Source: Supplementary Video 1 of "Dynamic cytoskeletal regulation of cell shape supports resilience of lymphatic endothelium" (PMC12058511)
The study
The authors examine the cells lining the blind-ended lymphatic capillaries of mouse ear skin, which take up tissue fluid. These cells are known for an oak leaf-like, lobed outline and overlap their neighbours. The authors use reporter mice, live imaging, gene deletion, cell stretching and modelling to study cell shape, junctions and cytoskeleton.

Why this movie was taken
It is part of the description of capillary cells in undisturbed skin of living, sedated mice. The mice are iMb2-Mosaic;Vegfr3-CreERT2 on an albino background; after Cre recombination, scattered lymphatic endothelial cells each express one membrane-localized fluorescent protein. Here individual cells expressing yellow fluorescent protein are shown, in a single panel. The display is greyscale and appears inverted, so labelled cells are dark on a light background; unlabelled neighbours are not visible. Two-photon microscopy, maximum projection of Z-stacks, one frame every 5 min for 210 min (clock in min:s). Scale bar 10 µm.

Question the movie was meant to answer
Does the outline of a capillary lymphatic endothelial cell change over a few hours, and if so, where along its border?

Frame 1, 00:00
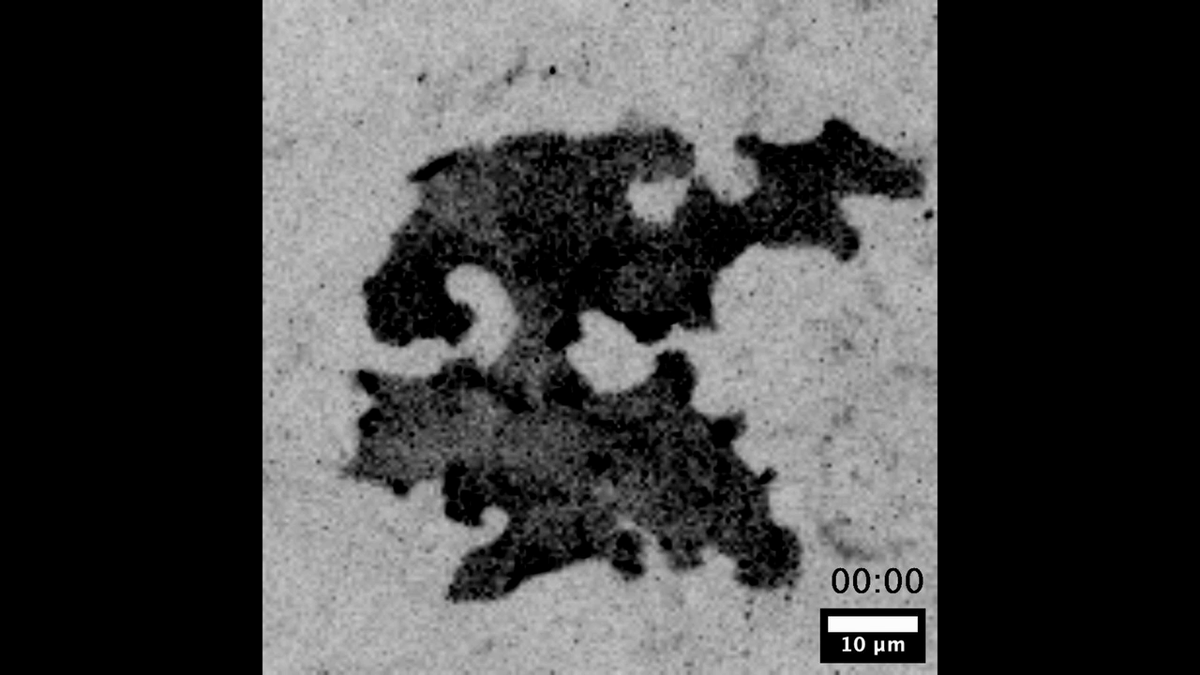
Lymphatic endothelial cells form the single-layered wall of a blind-ended capillary, where tissue fluid enters. In other work, neighbouring cells interlock through lobes, held by discontinuous, button-like VE-cadherin junctions along the lobe sides, while loosely attached, overlapping flaps between them admit fluid. Cortical actin and cell-cell adhesion probably set the contour, and fluid pressure and matrix tethers pull on it. This movie asks whether that border is fixed or continually remodelled in undisturbed skin.

At the start, the YFP-labelled endothelium is already deeply lobed: blunt lobes several micrometres wide alternate with rounded bays, some narrow-mouthed, including a hooked bay on one flank and a bulbous one opposite. Neighbours' lobes presumably fill these bays, but those cells are unlabelled. The two bays pinch the sheet to a bridge several micrometres wide, so this could be one very lobed cell about 60 µm across or two touching labelled cells; a still frame cannot decide. Another unlabelled pocket is nearly enclosed, with only a faint strip of membrane separating it from the outside. Membrane signal is stronger in many lobes and rims, perhaps from folded or stacked membrane, though projection also adds layers together. One frame gives shape, not motion, so this is the baseline for judging which lobes and bays move.

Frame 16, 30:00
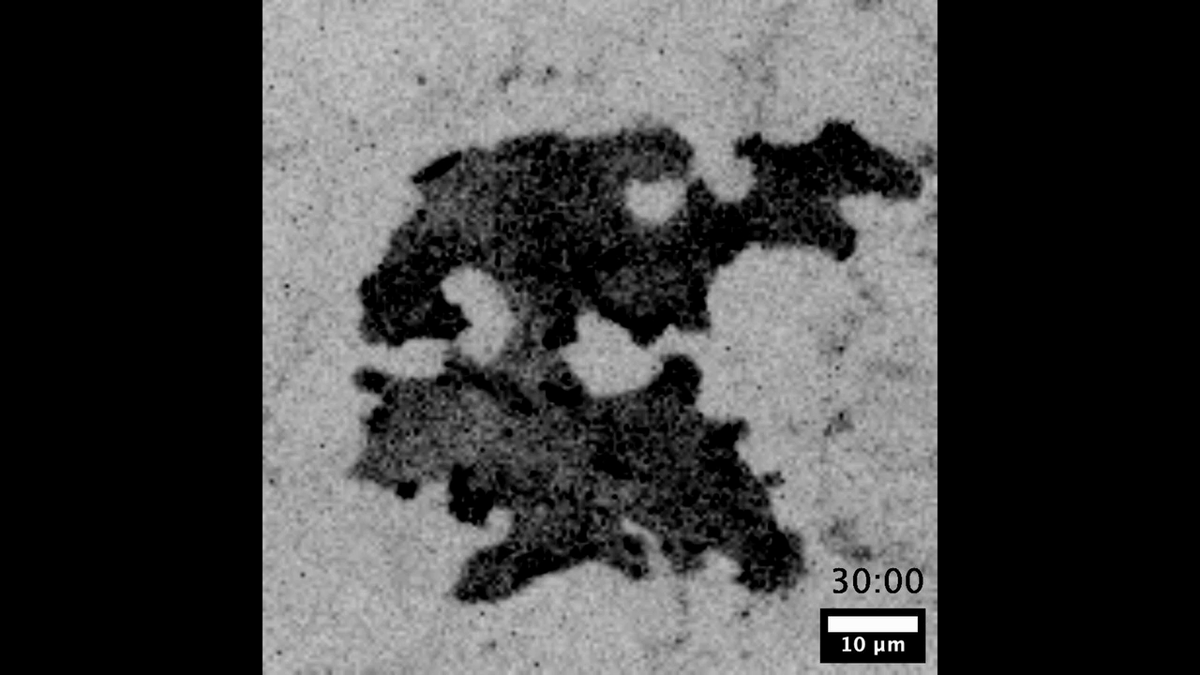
The endothelium holds its lobed plan for half an hour while small parts of its border are reworked. All the major lobes and both large bays persist, so they are not transient protrusions like those of a crawling cell. Changes are about a micrometre and local. The entrance of the hooked bay pinches down to about 1 µm as the lobe tip and the border facing it come close, and the bay's blind end starts to fill, so it loses some curl. The mouth of the bulbous bay instead widens from about 1.2 to 1.9 µm. Along the lower margin, the gap between two small lobes narrows by about a quarter to a third over 20 min into a curved cleft and stays narrow.

Actin turnover at lobe edges, or sliding of overlapping flaps, probably drives this, with junctions along the lobe sides and unlabelled neighbours holding the larger contour. The pocket-bearing half and the lower half also slide about 0.8 µm past each other in opposite directions. Tissue strain probably explains the sliding and part of the change at the two bay openings, though two labelled cells slipping along each other would look similar. The bridge persists, consistent with one cell but not proof.

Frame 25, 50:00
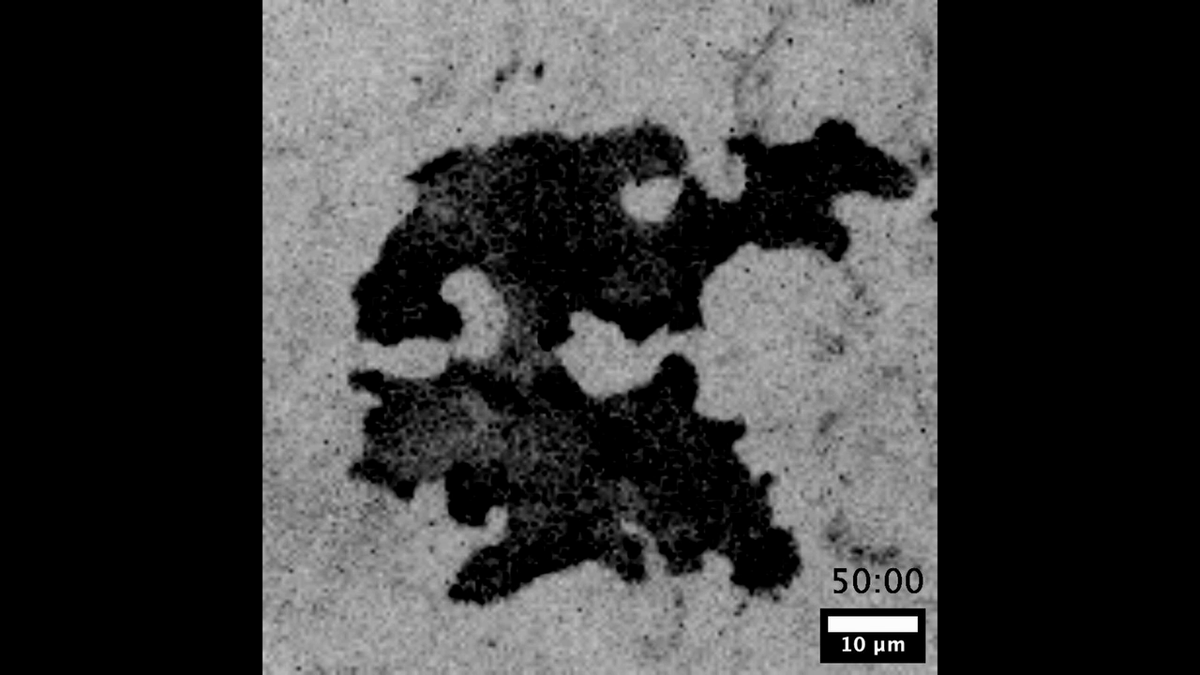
The endothelium keeps its lobes, bays and bridge through another 20 min, while its membrane edge is still adjusted at about the micrometre scale. The lobe tip inside the hooked bay changes from a stepped, slightly pointed end to a smooth, rounded one, mostly in the last 5 min, and the pinched entrance beside it reopens from about 1 to nearly 2 µm. That near-closure was therefore a reversible approach of two borders, not a fusion or a lasting seal. The bay's blind end meanwhile fills by roughly another half micrometre, so its loss of curl continues. A tiny spur on the flank opposite becomes a short, blunt nub, suggesting a local protrusion that is partly absorbed.

Cortical tension or small bursts of actin assembly could round these tips, and movement of the unseen neighbour in the bay could do the same. The narrow cleft along the lower margin persists, so that earlier change has held. The whole cell gains signal while the background also darkens, so this is probably imaging rather than new membrane, and may exaggerate slight lobe thickening. A shared sideways shift is likewise probably tissue movement.

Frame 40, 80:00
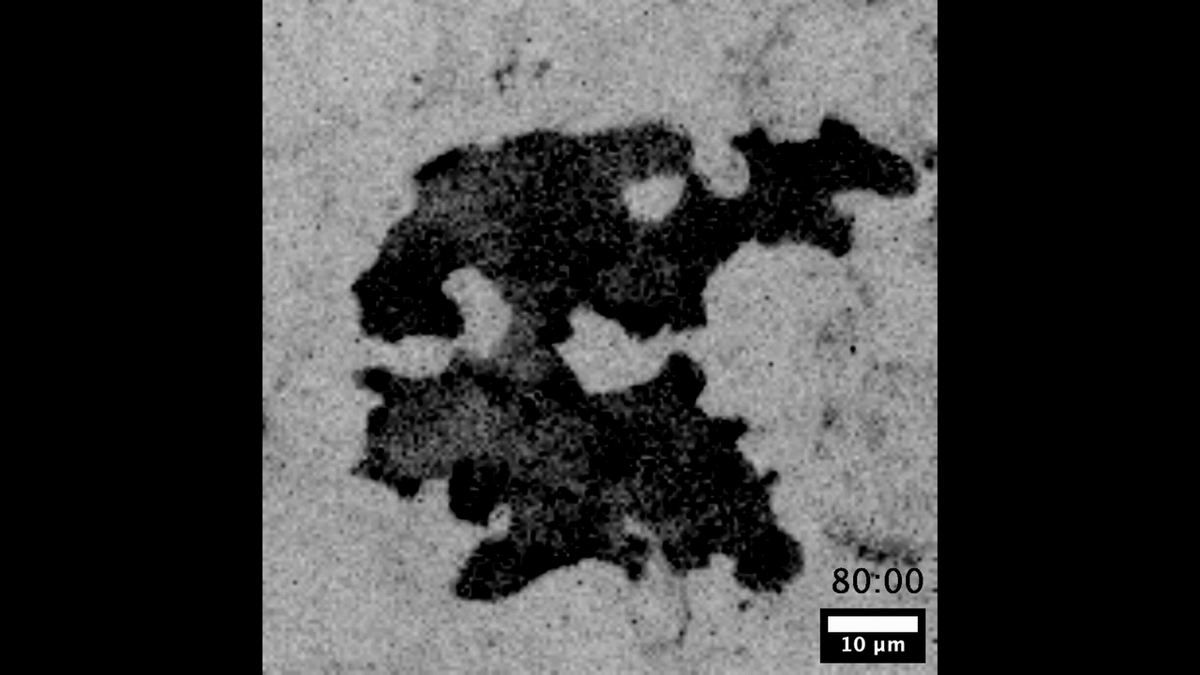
The endothelium still holds its whole plan at 80 min, with lobes, bays and bridge all in place, while small points on its border keep being reshaped. The clearest change is at the entrance of the hooked bay, which opens to about 2.3 µm by 65 to 70 min and then narrows to about 1.4 µm by 80 min. The lobe tip there is slightly uneven again, so its rounding at 50 min looks like fluctuation. Two borders are thus repeatedly approaching and parting, probably through local actin turnover or movement of the unseen neighbour between them.

On the upper left flank, a pointed corner shortens slightly, by well under a micrometre, and stays blunt in the later part of the interval. A thin edge or flap probably retracted there; slackening of a matrix tether or tilting out of the projected outline could look the same. The cleft on the lower margin persists and narrows, and the small lobe beside it becomes thinner, from about 4.7 to 3.9 µm.

Membrane signal over the sheet has dropped again without loss of area, supporting an imaging origin for the earlier gain.

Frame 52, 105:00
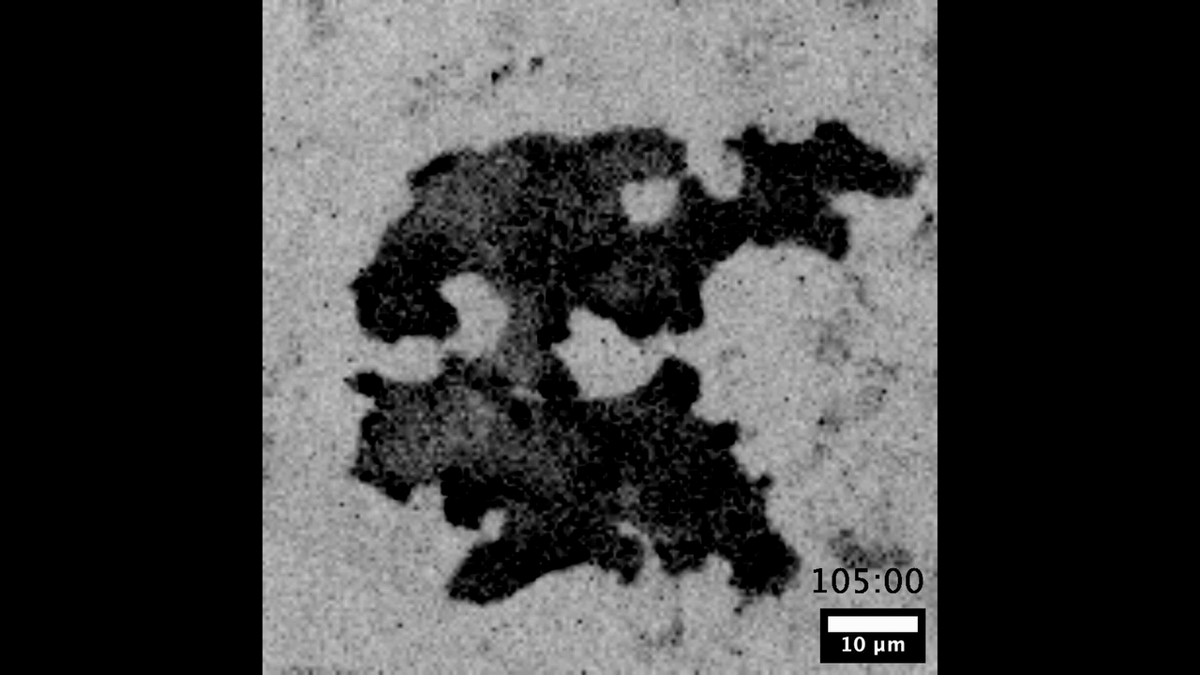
The endothelium keeps its lobed plan through 105 min and reworks it only at fine scale. Beside the lower-margin cleft, the small lobe that had thinned to about 3.9 µm by 80 min is fuller and blunter again, near 4.9 µm, leaving the cleft sharply curved. That thinning was therefore probably a reversible fluctuation. The lobe tip inside the hooked bay smooths again and the bay becomes rounder, while its entrance opens to about 2 µm by 100 min and begins to narrow again, another swing at the same place. Local actin turnover could drive both, as could shifting of the unseen neighbours that presumably fill these gaps.

A less expected change is at the lower end of the bridge, where membrane signal thins over the last 5 to 10 min and leaves a small pale slit above a dense patch. It appears just as the two halves of the sheet move about 0.2 µm farther apart and the mouth of the bulbous bay widens from about 1.8 to 2.4 µm. Stretching or unfolding of a thin bridge is therefore a plausible cause, although the timing alone does not prove it; two labelled cells meeting along a seam would fit too. One cell or two remains open, and the bridge itself has not parted.

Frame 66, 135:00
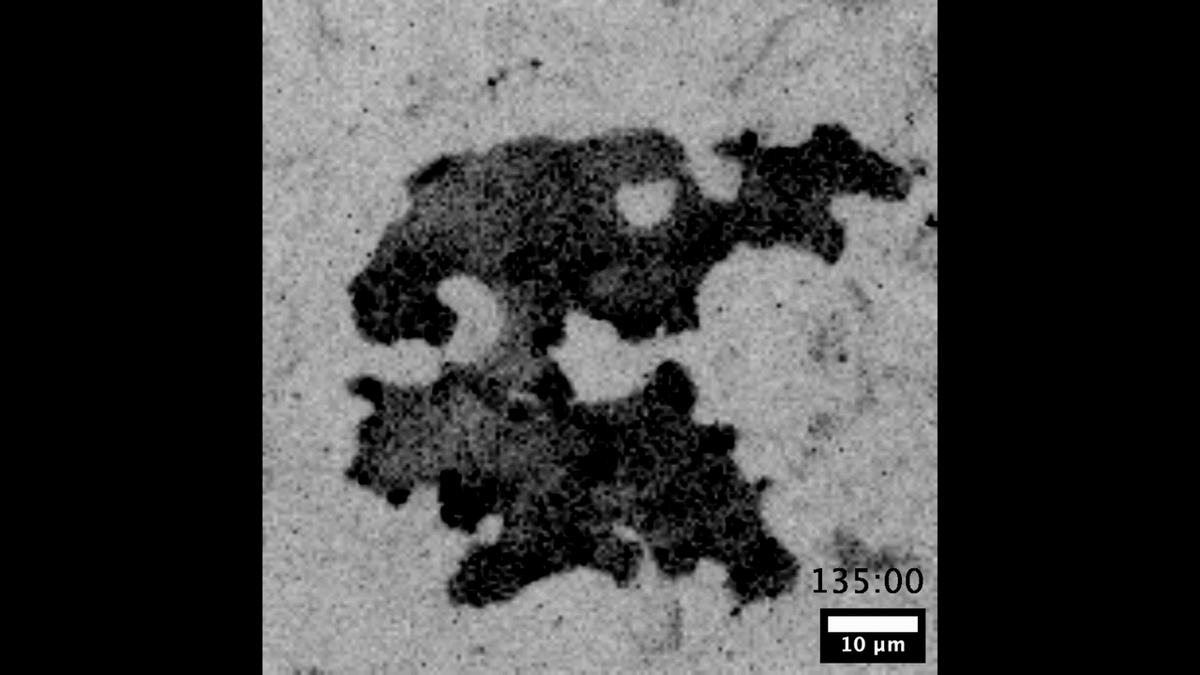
The endothelium keeps every major lobe, both bays and its pocket through 135 min, while small points on the border keep shifting. The entrance of the hooked bay pinches to about 1.1 µm at 110 to 115 min and then reopens to about 1.8 µm, its second near-closure followed by reopening. The mouth of the bulbous bay widens a little further, to about 2.7 µm. Retreat of the facing edges and the slow parting of the two halves could both contribute.

At the far right, the tapering lobe keeps its length. A small spot that merged with its tip at 105 min becomes distinct from it by about 120 min and then lies just beyond. A similar spot lay beside this tip from about 35 to 90 min, so it may be separate material or another cell's process rather than membrane shed by this lobe; a thread too faint to detect cannot be excluded. Near the base of that lobe, a corner facing the neighbouring cleft sharpens into a short point late in the interval.

At the bridge, the pale slit persists without parting the sheet, so it is more than a momentary flicker. This fits two labelled cells meeting, but also a thinned or unfolded region of one cell. Weaker signal in the last frame may exaggerate thin spots.

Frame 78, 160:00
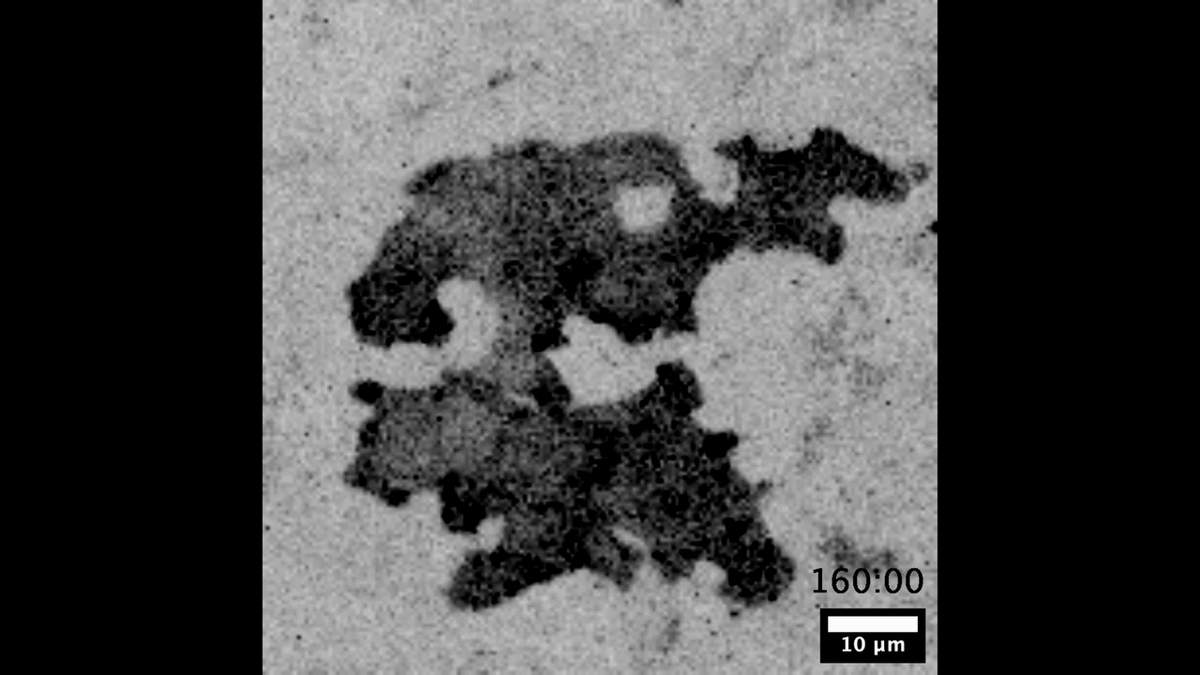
The endothelium keeps its lobes, bays and pocket through 160 min, but one stretch of border shows a clearer change: the entrance of the hooked bay opens from about 1.8 to 2.7 µm, mostly by 145 to 150 min, and stays open to the end of the interval. The small bump on the lower half that faced the lobe tip has withdrawn, so the narrow throat becomes a broad channel. Loss of local actin support or an advancing unseen neighbour could do this, and the slight parting of the two halves may add to it. The lobe tip itself is slightly angular by the end.

Beside the lower-margin cleft, the small lobe that had refilled by 105 min becomes slimmer and more tapered again, another swing in a repeatedly remodelled spot. At the far right, the spot beyond the lobe tip persists and looks like a small loop in the last frame; whether it belongs to this cell is unclear.

At the bridge, the pale slit narrows to a fine oblique line and the dense patch beneath it fades, while faint membrane still spans the gap. The slit is therefore not progressing toward separation; a shifting fold or a seam between two labelled cells both remain possible. Overall signal drops slightly without appreciable loss of area, so small thinning should be read cautiously.

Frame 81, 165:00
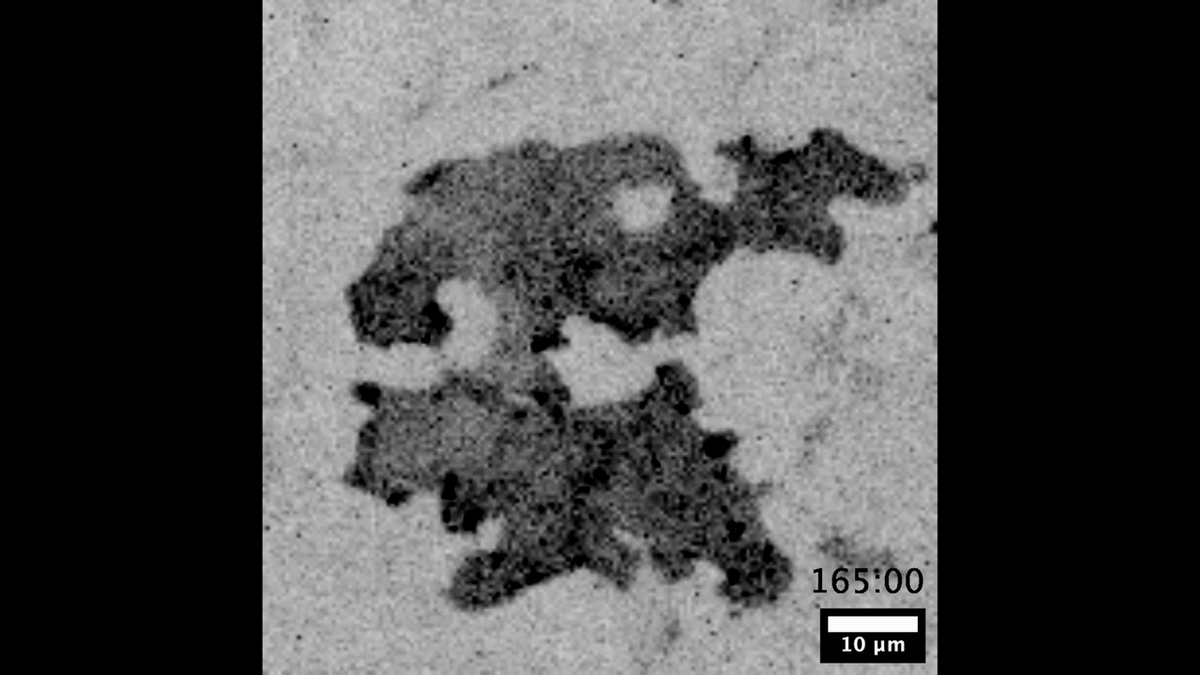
The endothelium does not visibly change shape over these 5 min: its lobes, both bays, the pocket, the narrow cleft on the lower margin and the small loop beyond the far-right lobe all stay in place. Border remodelling at the micrometre scale is therefore not continuous everywhere, and this stretch of 5 min is a quiet one.

Membrane signal falls across the whole sheet without any loss of area, so this is probably imaging rather than membrane removal. The dimming is still useful, because the densest membrane now stands out at the lobe tip inside the hooked bay, the nub above the bridge, the rim of the opposite bay and several small knobs on the lower flanks. Membrane is probably folded, stacked or turned edge-on there, perhaps where lobes overlap unseen neighbours, although junctions are not labelled.

At the bridge, faint membrane still spans the gap and the fine oblique slit persists, so one cell or two remains undecided.

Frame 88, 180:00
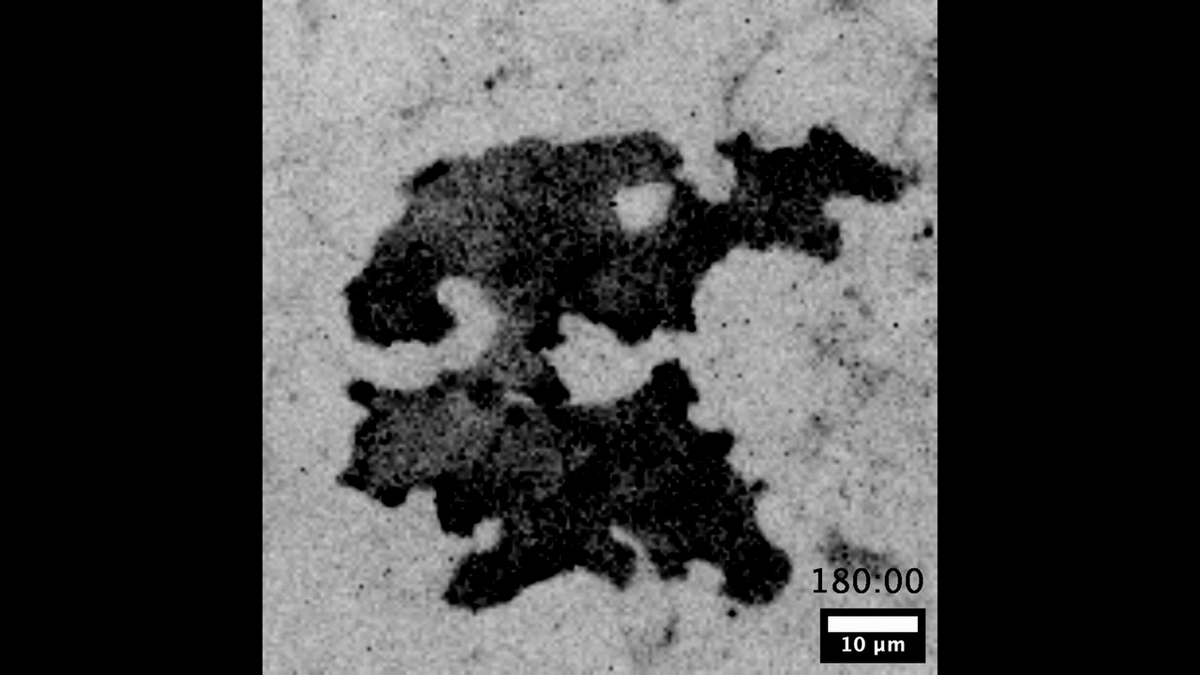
The endothelium keeps its lobes, bays and pocket through 180 min, and its border is again adjusted only finely. The lobe tip inside the hooked bay goes from slightly angular to rounded by the end, fitting local actin turnover under cortical tension or a shifting unseen neighbour. The entrance beside it is now about 3 µm wide, so the earlier opening has lasted rather than swung back. The lower-margin cleft stays open and curved.

Membrane signal climbs steadily over the whole sheet, and the small accompanying rise in apparent area is probably faint membrane becoming detectable, so this is probably imaging and could make lobes look slightly fuller. Because stronger signal would close a gap that was only apparent, it supports the wider entrance as real. It also tests the faint spots: the bridge slit stays pale while the membrane around it strengthens, making a real local gap, fold or seam more likely than weak signal alone. Membrane still spans the bridge beside it, so one cell or two remains open.

At the far right, the loop now looks like a faint smudge against the lobe tip. This spot has touched the tip and stood apart from it before, so contact now does not show that the two are joined.

